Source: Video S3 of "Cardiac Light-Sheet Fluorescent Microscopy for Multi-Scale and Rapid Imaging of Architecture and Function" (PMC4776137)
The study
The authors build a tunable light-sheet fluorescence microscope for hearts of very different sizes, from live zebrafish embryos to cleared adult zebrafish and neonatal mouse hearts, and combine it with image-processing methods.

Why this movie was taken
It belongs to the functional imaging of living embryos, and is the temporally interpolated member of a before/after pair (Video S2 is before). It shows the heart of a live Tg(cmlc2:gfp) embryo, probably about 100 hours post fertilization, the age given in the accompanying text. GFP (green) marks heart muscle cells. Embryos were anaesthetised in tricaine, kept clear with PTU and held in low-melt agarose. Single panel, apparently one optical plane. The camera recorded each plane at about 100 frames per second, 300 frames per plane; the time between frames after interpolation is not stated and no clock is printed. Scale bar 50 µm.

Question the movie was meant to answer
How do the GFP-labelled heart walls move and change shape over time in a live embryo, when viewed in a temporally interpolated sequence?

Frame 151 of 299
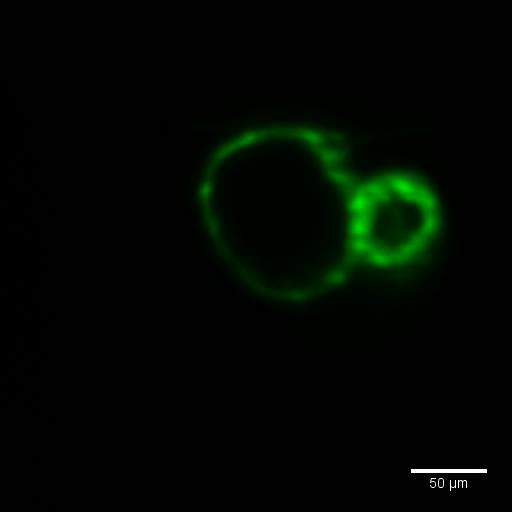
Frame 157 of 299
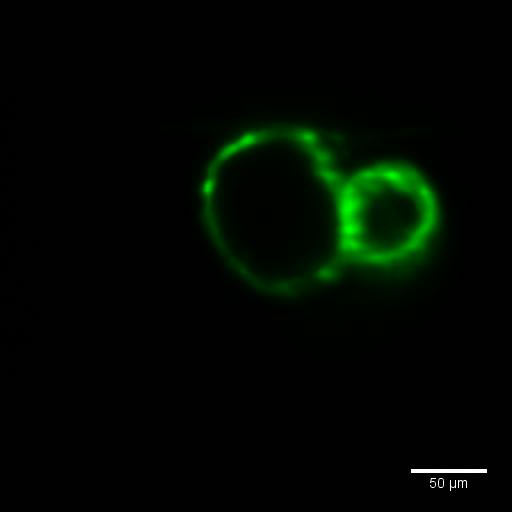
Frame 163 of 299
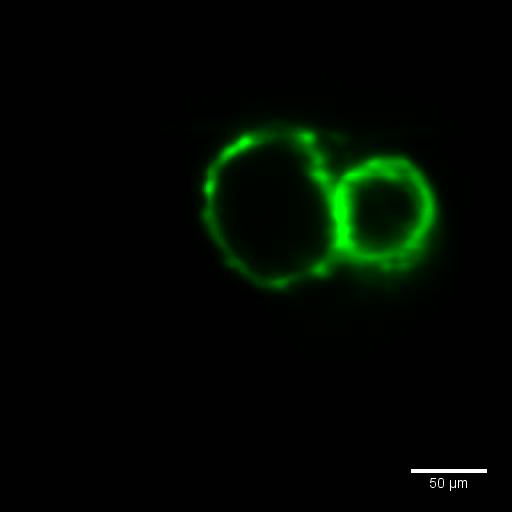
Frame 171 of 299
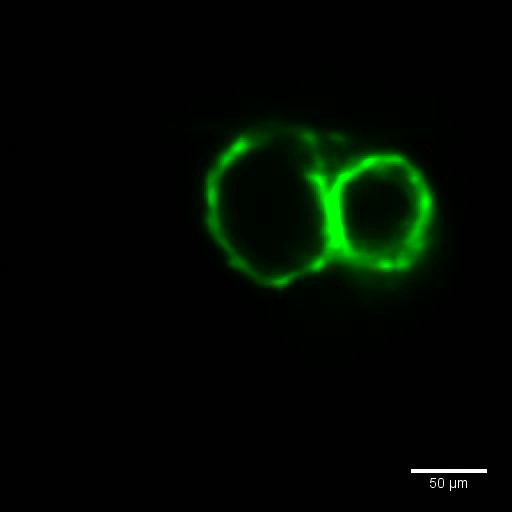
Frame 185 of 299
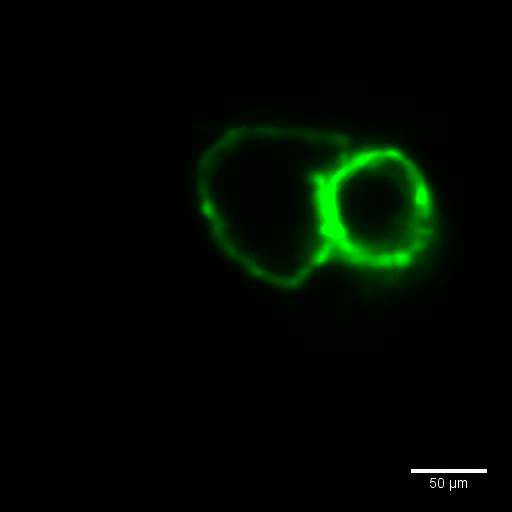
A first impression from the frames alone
Atrial contraction and relaxation seem to sweep around the wall, starting at the shoulder next to the ventricle. Seen: the shoulder rounds in at about 137 and is a straight inward slope by 145, before other atrial regions move much. The upper far wall is bright from about 151 to 171, and the lower far wall and floor sharpen from about 163. By 179 the upper far wall has dimmed and bows out, while the lower far wall and floor are still bright and the floor still rises. Frames 1-31 show the later part of the same order, and 290-299 show the shoulder leading again. Established: zebrafish beats normally start at the venous inflow and travel to the atrioventricular canal. Inference: relaxation follows the same route as contraction, as expected of an activation wave. A start beside the ventricle would mean either that the inflow lies near this shoulder in this plane or that activation is not simply inflow-to-canal here. Heart rotation through the sheet could also move a bright zone around the wall.

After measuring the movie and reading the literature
Atrium squeezes in a wave, likely from inflow
In all 11 measured heartbeats of one live zebrafish embryo the upper wall of the atrium tightened about a tenth of a beat before the lower far wall, which most likely shows the ordinary wave from the vein end of the heart cut at an angle by one optical slice.

What cannot be tested comes first: nothing in these files reports electrical or calcium activity, and the venous inflow is not marked. The cause of the pattern is therefore inference. All measurements are from one fish in one plane.

The claim was that the atrium contracts and relaxes in a sweep from the shoulder beside the ventricle, over the roof, down the far wall to the floor. The movie is a sixfold interpolation of about 50 frames, so I measured its raw source, Video S2, over 11 beats.

The core holds. The upper far wall led the lower far wall in 11 of 11 beats, in brightening, dimming, inward movement and outward return. The shoulder and right roof also brightened and dimmed before the lower far wall in 11 of 11. The lag from shoulder to lower far wall is about a tenth of a cycle.

Several details fail. The shoulder's lead in movement over the upper far wall is 0.22 frame, too small to trust. In relaxation the shoulder returns outward last, not first: 0 of 11 beats follow the proposed order. The floor is not the end of the sweep: it brightens, dims and moves in before the lower far wall in 11 of 11, and the lower-left wall is latest. Ventricular motion begins at or before shoulder motion, so passive pull there is likely.

A start beside the ventricle looks backward only in one slice. In the 3D rendering, Video S4, upper atrial rows brighten while lower rows are still at baseline, in 4 of 4 displayed cycles, although these are probably one looped cycle. If S4 has the same orientation, as it appears, its faint open upper-right end would be the inflow, and the sequence is the normal one (inferred). Rotation through the sheet remains possible, but the cavity section more than halves.

The paper measures only the ventricle. Fig S5 shows the same shape sequence at four depths, used to show synchronisation. Its time labels, heart rate and frame rate do not agree with one another for this recording, so I give no milliseconds.

The biology is established. Nearest is PMC5747520, with beats starting in the sinus venosus and a planar front moving from inflow to outflow; PMC3473062 places the pacemaker ring at the sinoatrial junction.

Verdict: a repeatable mechanical sequence in one heart, most likely ordinary inflow-to-canal activation cut obliquely (about 75%). What is left as new is only the timing measurement itself.

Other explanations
1. Passive pull or push by the ventricle as the cause of the whole pattern: about 12%; as a contributor at the shoulder: likely. FOR: ventricle right edge 10% onset at 0.35 and height at 0.41 of the cycle, against 0.42 at the shoulder; the shoulder returns last, 0 of 11 beats in predicted order. AGAINST: upper far wall, away from the ventricle, moves within 0.22 frame of the shoulder and brightens about 3.3 fold.

2. Rotation or tilt through the sheet as sole cause: about 10%. FOR: not excluded by one plane; brightness depends on wall in the sheet; floor and left floor are out of the proposed order (0 of 11). AGAINST: cavity area falls from 17,150 to 7,309 px; S4 shows top-before-bottom in a 3D rendering, though only one probable loop; similar shapes at four depths in Fig S5.

3. Ectopic or reversed start at the atrioventricular canal: about 2%. FOR: in 2D the start lies beside the ventricle. AGAINST: the adjoining ventricle is not shown to be the canal; the presumed canal in S4 is lower (inferred); floor near the ventricle moves later, 0.51.

4. Interpolation, saturation or display artefact: about 1%. AGAINST: present in raw S2, 11 of 11 beats.

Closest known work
Nearest: PMC5747520 (opened). 3D calcium maps: fewer than 10 sinus venosus cells start each beat at 52 hpf, and a planar front spreads from inflow to outflow. Same: ordered atrial spread. Differs: calcium, contraction blocked, younger, 3D.
PMC4161048 (opened): voltage and calcium maps 1.5-4 dpf; action potential starts in the atrium and crosses the canal slowly. Differs: electrical, blebbistatin-stilled.
PMC3473062 (opened): Isl1-positive pacemaker ring at the sinoatrial junction; earliest atrial activation mapped there in adult hearts.
PMC10185342 (opened, passages only): isochrone maps of depolarisation in wild-type hearts at 48-96 hpf.
PMC8284633 (opened): same kind of transgenic line; ventricular wall motion, relaxation propagating toward the atrium.
Left as new: only a GFP-based timing of contraction and relaxation around one atrial section in a beating heart of one fish. I did not find that plotted in these papers; it adds no new biology.

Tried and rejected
A shortest-path contour tracker settled inside the dim floor wall and was dropped. First-local-maximum radii were noisy at the shoulder and far wall. Replaced by region brightness, flood-filled cavity sectors (no leaks) and inner-edge timing per beat. Septal-contact displacement not used: mixed with ventricular filling. S1 not quantified: playback repeats and jumps. Absolute times and wave speed withdrawn, because the frame interval is inconsistent between the paper's statements.

